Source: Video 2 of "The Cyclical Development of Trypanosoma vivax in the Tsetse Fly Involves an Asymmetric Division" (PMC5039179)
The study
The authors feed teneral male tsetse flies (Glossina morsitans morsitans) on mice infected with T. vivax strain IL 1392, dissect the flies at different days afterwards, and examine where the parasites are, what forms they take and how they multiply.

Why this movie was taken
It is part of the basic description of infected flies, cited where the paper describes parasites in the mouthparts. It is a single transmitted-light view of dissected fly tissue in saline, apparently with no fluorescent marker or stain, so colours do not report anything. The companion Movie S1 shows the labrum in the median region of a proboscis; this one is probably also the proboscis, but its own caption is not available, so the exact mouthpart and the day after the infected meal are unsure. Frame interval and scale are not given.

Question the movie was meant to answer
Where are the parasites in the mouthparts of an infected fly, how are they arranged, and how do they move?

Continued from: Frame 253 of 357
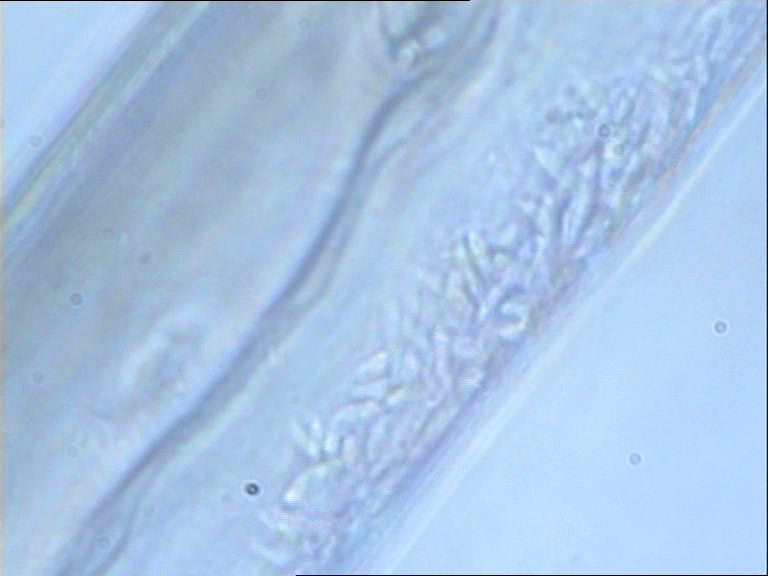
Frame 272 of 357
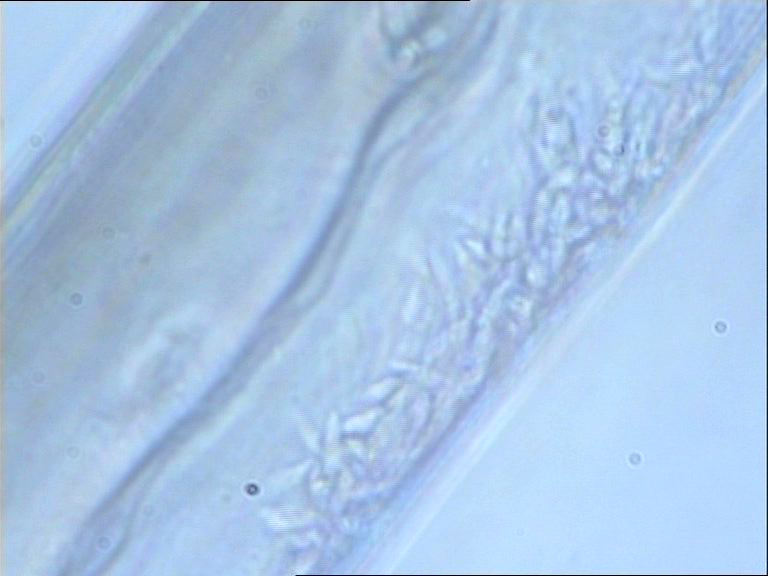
The rooted colony briefly extends its comb, then loses it again. Early on, evenly spaced tips stand in a row from the middle into the edge of the tuft nearer the bulbous fly structure. Within a few frames the row shortens and becomes uneven, and its bodies end splayed at different angles. Alignment can therefore spread across neighbouring groups, but no crest moves along the band, so contact and fluid drag still suffice to explain it.

Near the wall, the hooked profile flattens, rounds up again and fades to a small bright patch, as a flexible cell uncurling or tilting would. Beside it, a compact, rounded profile appears midway and keeps its place to the end; an end-on cell is likely, though a dividing form is not excluded.

In the tuft nearest the bulbous structure, bodies arch around a bright patch, then loosen as an oval outline reaches into the lumen. Farther along, small rounded outlines give way to pointed, leaf-shaped cells, with no visible departure.

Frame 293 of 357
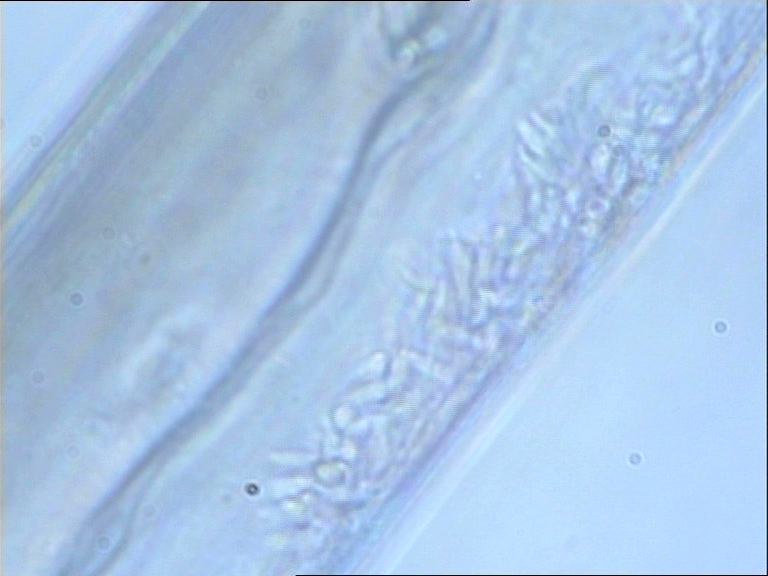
The rooted colony splits its inner edge into two aligned groups with a notch between them. In the tuft nearest the bulbous fly structure, the arched bodies draw together early into a few side-by-side spindles that hold a shared lean to the end. Just behind them, nearer the wall, a broad, rounded outline forms around midway and stays in place. It is larger than the usual end-on profiles, so it is probably cells curved around one another, although a single curled or dividing cell remains possible.

In the middle, the compact profile near the wall turns angular, then hooked, and is lost, which favours a flexible cell curling over a lasting round form. Its neighbours look short and bent for several frames, then late on stand up as a comb again, while the tuft beside them barely changes, so posture is still set locally.

Farther along, leaf-shaped cells give way to rounded, ringed profiles that shift among themselves, probably by tilting. No parasite visibly departs.

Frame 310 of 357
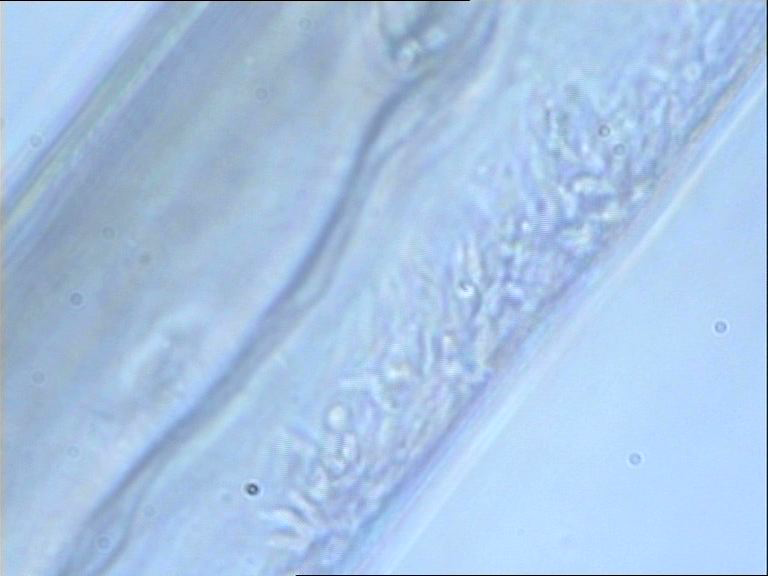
The rooted colony curls part of its tuft nearest the bulbous fly structure, and the side-by-side spindles there lose their shared lean. The broad, rounded outline behind them narrows, then gives way to several smaller rounded profiles; by the end, curved bodies lie crosswise close to the wall. This supports several cells bent around one another over a single large dividing cell, although the swap cannot be followed cell by cell. Fine striping over this patch midway, the video-scan effect again, suggests vigorous beating as it rearranges.

In the middle, the comb shortens, stands up again as evenly spaced, parallel bodies, then thins out late. A bright, hooked profile sharpens at its edge, probably one cell curling. Short profiles partly fill the notch between these groups, most likely neighbours leaning in or coming into focus.

Farther along, plump spindles give way to fainter, slender tips slanting into the lumen beside a rounded profile. No parasite visibly departs.

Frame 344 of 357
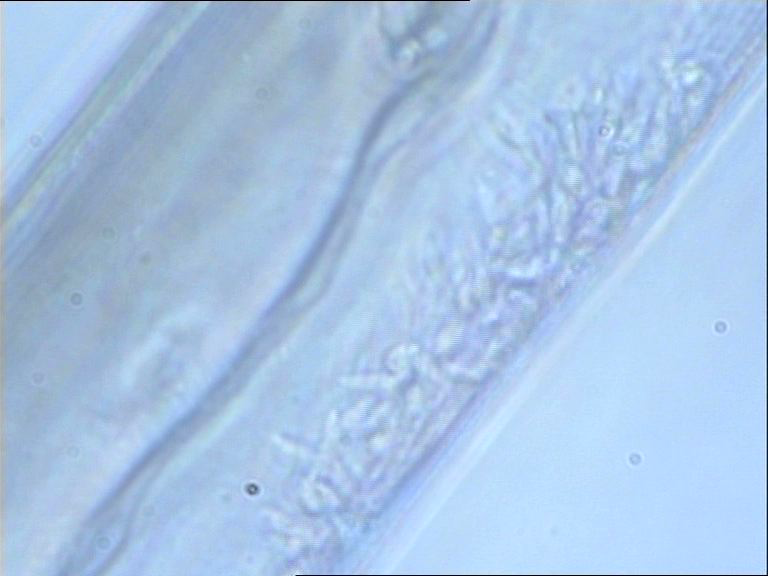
The rooted colony uncurls its tuft nearest the bulbous fly structure. The curved bodies lying crosswise near the wall open out within a few frames, and long, slender cells then stand side by side and end as a broad fan into the lumen. Such quick straightening suits flexible, tethered cells released from bending against their neighbours. Behind the fan, a ringed profile appears midway and is soon lost, probably a cell curled or seen end-on.

In the middle, the hooked profile rounds into a bright, ringed spot that keeps its place for about 20 frames, with a separate leaf-shaped outline standing beside it toward the lumen. Late on the two run together into one bent, J-shaped body, then blur away. They may be the two halves of one strongly curved cell that straightens into view, or two overlapping cells; a dividing form is not shown. Their neighbours end short and disordered while the adjacent fan is extended, so posture is still set locally.

Farther along, a rounded profile holds its place through half the interval, then gives way to elongated bodies. One pointed cell there reaches into the lumen from the same site throughout the interval, swaying only slightly, and no parasite visibly departs.

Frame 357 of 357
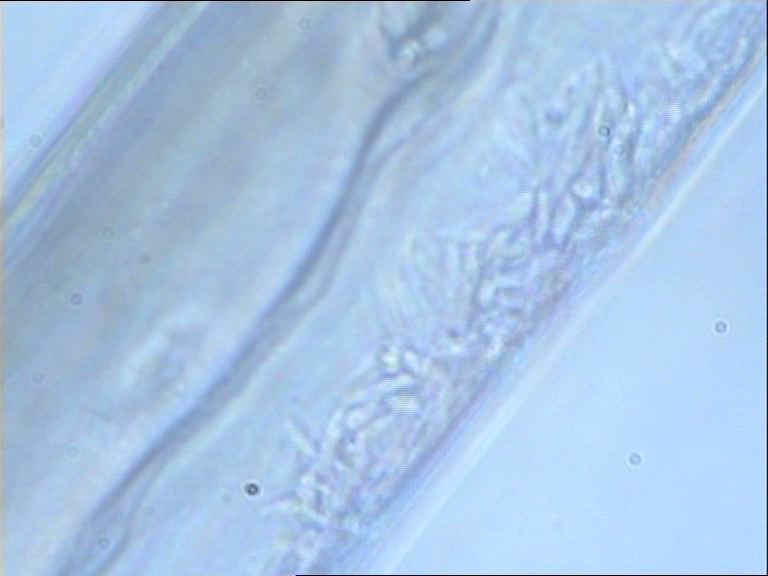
The rooted colony ends the movie still beating at its wall, having folded one fan of cells and raised another. Nearest the bulbous fly structure, the broad fan narrows and its long bodies come to slant together. A ringed profile sharpens at their base, turns angular and keeps its place to the end, probably a cell curled or seen end-on, though a dividing form is not excluded. As the fan folds, it uncovers the fixed dark mark in the lumen, which has been there since the first frame and is not a parasite arriving.

In the middle, pale tips rise into a comb while the cells behind them stay bent crosswise near the wall, so posture varies with depth in the band too. Farther along, a curled cluster opens into slanting spindles, and the pointed cell keeps reaching out from its old site while swinging steeper.

Across the movie, cells nearer the bulbous structure lean toward it while those at the far end lean the other way, as if the crowd splays outward from within. Persistent position with reversible posture fits anchored epimastigotes, but their stage and flagellar attachments remain unseen.

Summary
*T. vivax* lives in the labrum, the tsetse food canal, as a crowded colony along one wall, with its cells' free ends reaching into the lumen. From other work, its whole fly cycle takes place in the proboscis: epimastigotes attached to the food-canal wall multiply, and some enter the hypopharynx to become infective metacyclics (PMC5606065).

Here the colony is dense from frame 1, and the band keeps its place to 357 while its cells beat. The overall picture of postures is largely replaced within about 4 frames and forgotten by about 20, yet single cells keep their sites far longer. One long cell stands on a bent, nearly fixed base from about 83 to 146 while its free part swings, and a pointed cell at the far end reaches out from one site from about 292 to 357. Slender cells repeatedly line up into combs and disorder again: a comb forms by 175, is lost by 209, returns by 220, collapses by 230 and is rebuilt by 253. A faint cell that looked detached at 209 swings down to lie along the edge by 230. Rounded profiles often give way to spindles in place, probably by tilting or uncurling. The fly's tissue stays still, so the parasites generate the motion. Time is given in frames because no interval is known.

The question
The movie answers this largely. The parasites sit inside the labrum, as a nearly continuous band several cells deep along one wall, with no motion seen beyond the central cord (frames 1 to 357). The companion movie shows the same place at lower magnification: the mouthpart is the labrum, and the moving parasites form one bounded patch on that wall. They are arranged as tufts, fans and combs with bases crowded at the wall and tips in the lumen (frames 1, 197, 253). On average, cells nearer the bulbous structure lean toward it and those at the far end lean away, through the whole movie. They move by swaying, bending and curling in place, and no parasite visibly swims free (frames 43, 103, 357). The cells' stage and the flagellar attachment are not shown. With no frame interval or scale, beat rate and speed cannot be given.

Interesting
1. Only one wall carries a visible colony, in a patch that lies beside the fly's bulbous structure. The infection may spread by division from a few founders, which would also explain a crowd that splays outward from within, or that surface may favour attachment. In other work trypanosomes attach near the labrum's mechanoreceptors, and infected flies probe more often (PMC5606065); whether the bulb is such a receptor is a guess. The asymmetry in this focal plane is clear, but its cause is not, and focus may hide other cells. Serial optical sections along whole proboscises, and mixed infections with differently tagged strains, would test this.

2. Neighbours align into combs, then lose order, while adjacent groups differ (frames 175 to 253). Changes of lean are shared over less than about one cell length, with no consistent delay along the band, so a travelling wave is not supported. Contact and fluid drag could suffice, and crowding might help the colony withstand blood flow. I am confident that alignment is local, not of its mechanism or benefit. High-speed imaging in media of different viscosity, and at low and high density, would test it.

3. Rounded or hooked profiles persist near the wall (frames 197, 253, 357). Most are probably tilted or curled cells, since several became spindles or bases of upright outlines, but some could be dividing: in cultures of this strain about a quarter to a third of attached epimastigotes were dividing (PMC3246432). Confidence is moderate. DNA staining of nuclei and kinetoplasts, with fast focal stacks, would separate these.

